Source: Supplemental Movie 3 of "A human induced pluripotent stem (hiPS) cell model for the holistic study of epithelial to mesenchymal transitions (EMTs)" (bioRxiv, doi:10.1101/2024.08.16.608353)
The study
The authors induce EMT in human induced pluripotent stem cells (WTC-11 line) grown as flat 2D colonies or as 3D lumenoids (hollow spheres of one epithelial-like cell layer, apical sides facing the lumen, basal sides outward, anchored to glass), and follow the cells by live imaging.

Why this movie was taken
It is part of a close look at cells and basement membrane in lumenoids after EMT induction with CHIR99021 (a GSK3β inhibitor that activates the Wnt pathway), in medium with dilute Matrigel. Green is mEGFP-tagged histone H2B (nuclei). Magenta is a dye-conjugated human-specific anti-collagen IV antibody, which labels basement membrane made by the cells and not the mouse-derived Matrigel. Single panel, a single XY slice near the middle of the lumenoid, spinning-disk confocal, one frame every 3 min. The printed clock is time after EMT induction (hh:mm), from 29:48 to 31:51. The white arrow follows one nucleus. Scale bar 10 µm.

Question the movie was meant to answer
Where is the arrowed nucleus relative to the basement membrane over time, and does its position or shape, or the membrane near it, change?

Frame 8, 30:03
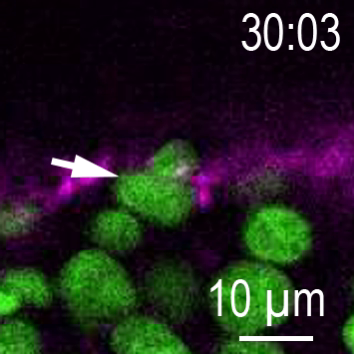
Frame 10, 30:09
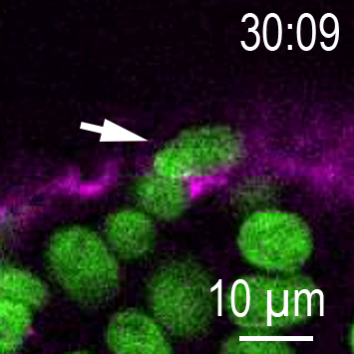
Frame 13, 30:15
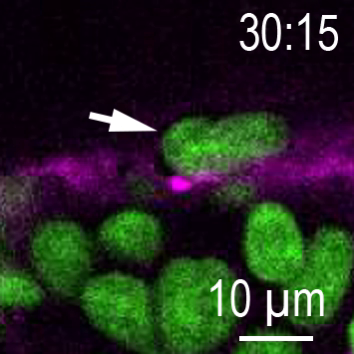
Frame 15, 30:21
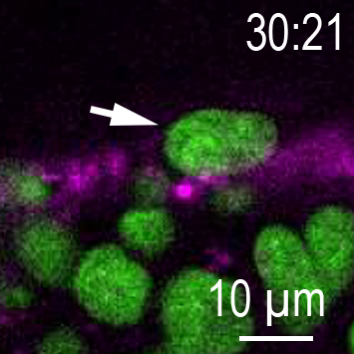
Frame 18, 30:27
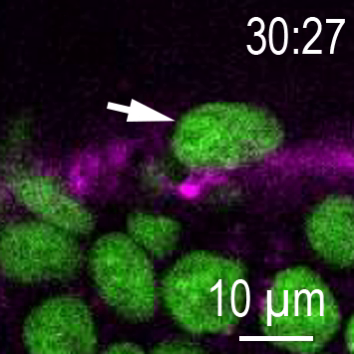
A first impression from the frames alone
Several nuclei use one exit site in sequence over about an hour. Seen: the arrowed nucleus crosses at about 29:57-30:12, a second profile appears and moves outward at about 30:36-30:45, and a third passes as two lobes at about 30:54-31:03. All lie within several micrometres of the same gap. The first and third show a waist at the collagen IV edge, and each clears within roughly 9-15 min. Inference: the opening may be a shared gate that one cell makes and others exploit, so exit could be limited by rare openings rather than by how far each cell has gone through EMT. The second crossing was largely out of plane.

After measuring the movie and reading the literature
Three nuclei leave through one membrane stretch
In one clip of one hollow cell ball, three of the six nuclei that newly appeared outside in about an hour left through the same thin 15-17 µm stretch of its membrane, but a single optical slice cannot show whether they shared one hole, and nothing here shows that openings limit exit.

Two things cannot be settled from this clip. Whether three nuclei used one hole needs the Z-stack, and whether openings limit exit needs a map of exits over whole lumenoids, or a perturbation. Neither could be run.

Cells inside a lumenoid are enclosed by a collagen IV shell they made themselves, and about 30 h after EMT induction they begin to leave. The sequence the first reader described is real. Nucleus 1 crosses at 29:57-30:12, nucleus 2 at 30:33-30:42 and nucleus 3 at 30:51-31:03. All pass within one 15-17 µm stretch between a collagen block and a bright collagen spot. They are 3 of 6 nuclei that newly appear outside, in one movie of one lumenoid.

Two of the three exits, the second and third, coincide within 1-3 µm. The first lies 4-7 µm nearer the spot. That is less than a nuclear diameter, so one aperture is possible. But nucleus 2 comes from another plane, a collagen strand arches over nucleus 3 just before it crosses, and collagen in the stretch never falls fully to background. Neighbouring holes are as likely. Only nucleus 1 has a measurable waist, about 5.2 µm; the printed arrow covers that of nucleus 3.

The gate reading is not supported, though not excluded. The stretch was already dim before the first nucleus entered, so the first cell need not have made it weak. The other three newcomers appear elsewhere in the 48-µm crop, but none was seen crossing, which weakens that objection. Counting all newcomers, such clustering has a chance probability of 0.28-0.68; counting only nuclei 2 and 3 it is 0.04-0.17, in a window chosen afterwards. The paper shows dozens of holes at 36 h but few large ones at 24 h, so their number at 30 h is unknown. A second exit through one hole is seen in 0 of 2 other movies, both short, and in Movie 1 the hole looks closed after one exit.

The simplest account is ordinary passage of crowded cells through a thin patch. Its cause is untested. The paper reports larger later holes, two-way crossing and cells trapped by mature membrane; Fig. S1 prints these frames without remarking on the other exits.

The nearest known work is in cancer spheroids wrapped in basement membrane, where holes hold several cells and later cells trail behind leaders without making more holes. Neutrophils also leave vessels one after another through basement-membrane hotspots. What is left as new is small: a live order of three exits from one patch in stem-cell EMT.

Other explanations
(a) Separate neighbouring holes. For: exit 1 is 4-7 µm from the others; nucleus 2 comes from another plane; a strand arches over nucleus 3 before it crosses and overlies it at f28-31. Against: separation under one nuclear diameter (about 10 µm), patch weak between exits. About 0.4 as the literal geometry; compatible with the best explanation. Deciding test: 3D stack; not in the movie file. (b) A gate made by the first cell and limiting for others. For: order in time, nucleus 1 is squeezed, and 3 of 3 followed crossings were here. Against: patch already thin at f1-3; 3 of 6 newcomers appear elsewhere. Chance estimate with nucleus 1 as reference and a 48.5-µm field: two or more of five other newcomers within a 10, 15 or 20-µm window, P = 0.28, 0.49, 0.68; counting only nuclei 2 and 3, P = 0.04, 0.10, 0.17, with the window chosen afterwards. So clustering is neither shown nor excluded. Needed and not run: exit map over the whole lumenoid, ablation, EMT reporter. Reuse of an opening made by the first cell about 0.15; scarcity as the limit about 0.1. (c) Z-motion or drift making nuclei only appear to cross. Low for nuclei 1 and 3, which move continuously across the collagen line; moderate for nucleus 2, which enters from out of plane.

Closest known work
Nearest: PMC9498339 (opened), cancer spheroids inside a collagen IV basement membrane. SAME: holes that fit multiple nuclei, holes containing one or more traversing cells; at 24 h more cells trail behind leaders with no change in hole size or number, read as following paths of least resistance. LEFT AS NEW HERE: a nucleus-by-nucleus live order of three exits in hiPS EMT, from one patch in one lumenoid, single hole unproven. PMC6456621 (opened): several neutrophils in sequence leave through one basement-membrane/pericyte site (hotspot II); different cell type and barrier. PMC6581915 (opened): immune cells cross pre-existing weak spots in 5-30 min, holes sometimes stay open, portals called rate limiting; differs in cells, direction and collagen I layer. PMC3448630 (opened at matching passages): neutrophils use and expand low-expression regions of vascular basement membrane. PMC5640679 and PMC10605924 (abstracts only): gaps and holes used by cancer cells. PMC10171865 (abstract only): mouse gastrulation EMT, not exit holes.

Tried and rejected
Landmark-referenced exit positions: exits 2 and 3 coincide, exit 1 does not. Collagen profile along block-to-spot arcs to decide one hole or several: intermediate signal, inconclusive in one slice. Waist of nucleus 3: rejected, the minima lie under the white arrow. Random-placement estimate: not significant with all newcomers counted (0.28-0.68), borderline with only nuclei 2 and 3 (0.04-0.17), window and field both selected. Second exit through one hole in Movies 1 and 2: 0 of 2, too short. Not runnable from a 2D clip: 3D exit map, ablation, EMT reporter. Searches for an hiPS or gastrulation account of shared exit holes: none found.

